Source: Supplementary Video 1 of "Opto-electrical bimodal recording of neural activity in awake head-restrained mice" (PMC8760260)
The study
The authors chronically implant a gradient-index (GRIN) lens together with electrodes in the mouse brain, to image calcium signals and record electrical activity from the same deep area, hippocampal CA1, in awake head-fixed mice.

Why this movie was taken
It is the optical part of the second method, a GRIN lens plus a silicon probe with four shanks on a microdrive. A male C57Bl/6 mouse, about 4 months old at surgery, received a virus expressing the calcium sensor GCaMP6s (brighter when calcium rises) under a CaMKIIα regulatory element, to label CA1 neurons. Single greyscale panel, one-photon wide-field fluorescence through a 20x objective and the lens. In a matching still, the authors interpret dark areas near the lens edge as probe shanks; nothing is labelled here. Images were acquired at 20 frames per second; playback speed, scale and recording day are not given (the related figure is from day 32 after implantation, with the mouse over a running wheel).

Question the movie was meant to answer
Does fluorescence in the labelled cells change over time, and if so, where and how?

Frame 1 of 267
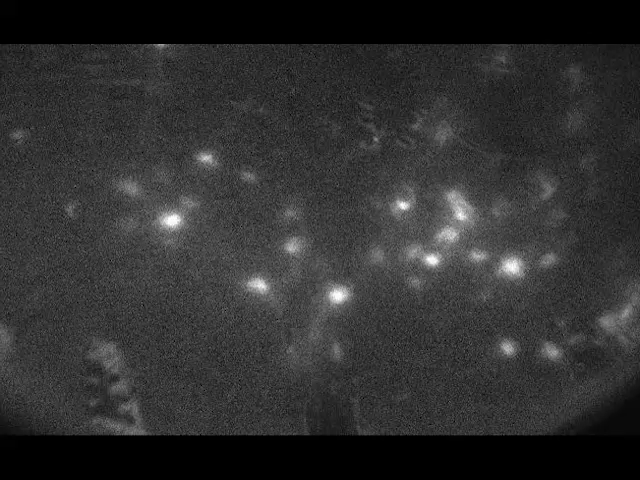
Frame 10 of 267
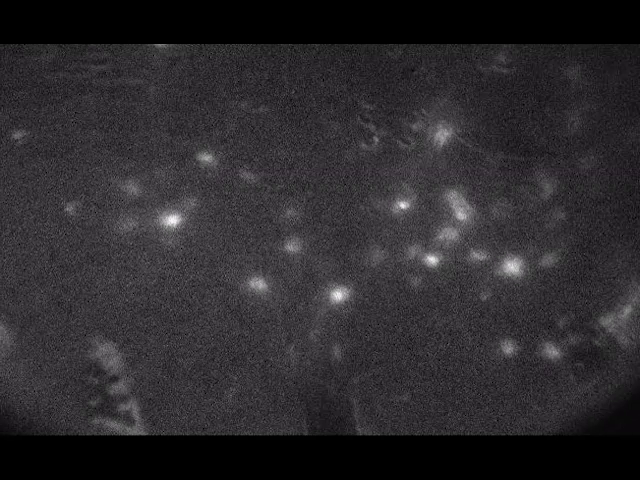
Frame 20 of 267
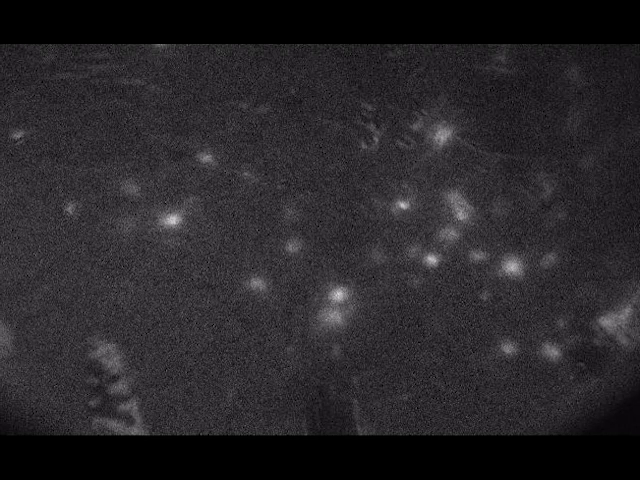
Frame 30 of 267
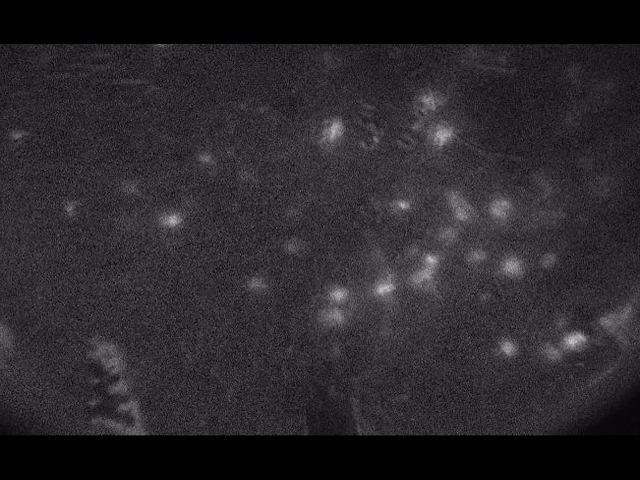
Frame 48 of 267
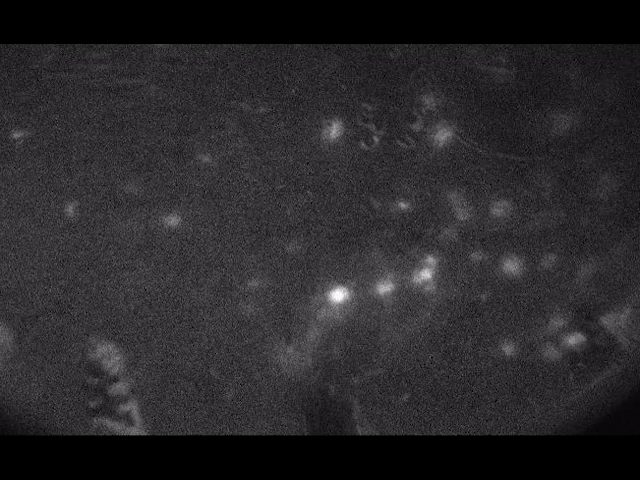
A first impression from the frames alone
The group active at frame 1 largely returns at frames 184–215, and its last members may return in the same order. Seen: many neurons bright or visible at frame 1 light again in frames 184–215. They include the bright cell of the frame 64 pair, the large soma toward the lens-edge side, the compact lens-edge cell, a lateral cell and several cluster cells. In both episodes the far-side neuron then climbs slowly (about frames 1–16 and 197–209), and the diffuse notch-tip neuron follows (about frames 18–20 and 213–215). The delay is roughly 10–15 frames each time. Inference: this could be the same assembly reactivated with a partly preserved order, with frame 1 catching the tail of its first activation. Against this, some strong late cells (the elongated neuron, its neighbour and the lateral bright cell) are not seen at frame 1. Some frame 1 cells do not return, and two episodes cannot exclude chance.

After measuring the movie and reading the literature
Apparent return of a cell group: unproven
In this mouse hippocampus movie 14 of 28 cells glowing at the start light up again during the busiest stretch, but so do 10 of 35 cells that were dark at the start, and no shared firing order was found, so a returning ordered group is not shown.

Many CA1 neurons already glow when this movie opens. The reader proposed that the same group lights again at frames 184-215, its last members in the same order. The tests this needs are membership, order, alignment to wheel or field potential, and further episodes. Membership is inconclusive, order came out against, and the last two cannot be run.

What is seen is partly as described. The field moves at most half a pixel with no repeated frames. From 78 extracted footprints, 13 of 16 matched returners sit within 1.5 pixels of their earlier position; two others fail the match, probably through crosstalk. But 'largely returns' is too strong: 14 of 28 cells bright at frame 1 switch on again, and so do 10 of 35 that were dark (p about 0.07, or 0.18 after allowing for window choice). The window overlaps the busiest stretch counted. Some of the brightest opening cells stay silent.

Some results speak for a group. On raw traces the excess persists, and at the largest-rise threshold it is 14 of 30 against 7 of 36 (p=0.018, uncorrected). Circularly shifted events give fewer returners than seen (5.7 against 13), although that ignores the shared busy stretch. A true 50% return would be detected only about half the time. A loose, unordered group therefore remains possible, at about one in four.

The ordered ending is accurately seen but not specific. The far-side neuron leads the notch-tip neuron by 13 and then 14 frames. Yet the notch-tip neuron fires strongly near frame 117 with the far-side neuron flat, and the far-side neuron rises again after it near frame 30. Sliding one train against the other reproduces a matched delay in a quarter of shifts. Across cells, 26 pairs repeat a delay against 34 expected, while a planted ten-cell repeat is detected. Eight cells with onsets in both periods share no clear order (tau 0.18, p=0.53).

My reading is that separately recurring transients overlap in a busy stretch. What makes it busy is untested. Fig. 6d plots repeated transients in single neurons; Fig. 5 shows only hardware; the text read analyses no assemblies. The nearest paper opened, PMC9640218, shows CA1 assemblies recruited across many ripples. Nothing here is left as new.

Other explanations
(1) A loose ensemble re-engaged without fixed order, about 25%. For: 14 of 28 vs 10 of 35 (p=0.07), 14 of 30 vs 7 of 36 for large rises on raw traces (p=0.018, uncorrected for nine threshold pairs); circular-shift p<0.001. Against: 0.18 after window choice; odds ratio near 1 with most normalised thresholds; no population-vector lag above shuffles (best lag 99 frames, p=0.19), though this test had no planted control.
(2) A preserved firing order, about 3%. For: delays of 13 and 14 frames in one pair; two other pairs involving the far-side cell also repeat a delay (one before it, one after its second rise). Against: 26 pairs vs 34 expected, tau 0.18 (p=0.53), notch-tip event at 117 alone.
(3) A cycle of about 97 frames (notch-tip cell at 20, 117, 214), about 2%. Against: 10 within-cell lags of 91-103 frames vs 7.4 expected; no lag significant after searching (p=0.26).
(4) Artefact (motion, splice, neighbour mistaken for the same cell), about 2% for the whole pattern. Against: 13 of 16 footprints within 1.5 px, field motion at most 0.5 px. For: two footprints do fail; the bright left cell (172,168) and the frame-143 cell (168,189) are neighbours.

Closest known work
PMC9640218 (E-Cannula; passages opened), nearest opened: calcium imaging plus electrodes in mouse CA1, assemblies of 30-140 cells recruited selectively across many ripples, tested with shuffles. Same: bimodal CA1 recording and ensembles that return. Differs: two-photon, hundreds of ripples, LFP alignment; here two episodes, no LFP.
PMC9363116 (passages opened): developing CA1 imaging, not the same phenomenon; cites Villette et al. 2015 'Internally recurring hippocampal sequences'. PMC9640218 cites Malvache et al. 2016 'Awake hippocampal reactivations project onto orthogonal neuronal assemblies'. Neither original was found or opened; leads by title only.
PMC5557927 (abstract only): CA1-like sequences during movement in retrosplenial cortex.
Left as new: nothing; a returning CA1 ensemble would be a case of a known kind, and this clip does not establish one.

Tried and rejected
Range-normalised brightness for membership: biased against returners; absolute brightness used, which favours bright cells instead. Circular shift of events for overlap (p<0.001): kept as evidence against my reading but not as the main test, because it removes the busy window shared by non-members. Population-vector similarity: null, no planted control. About 97-frame lag: null after search. First order tests included crosstalk footprints or a window to frame 245; rerun more strictly, still null. CNMF-E was not available; constrained NMF was used and membership repeated on raw traces.

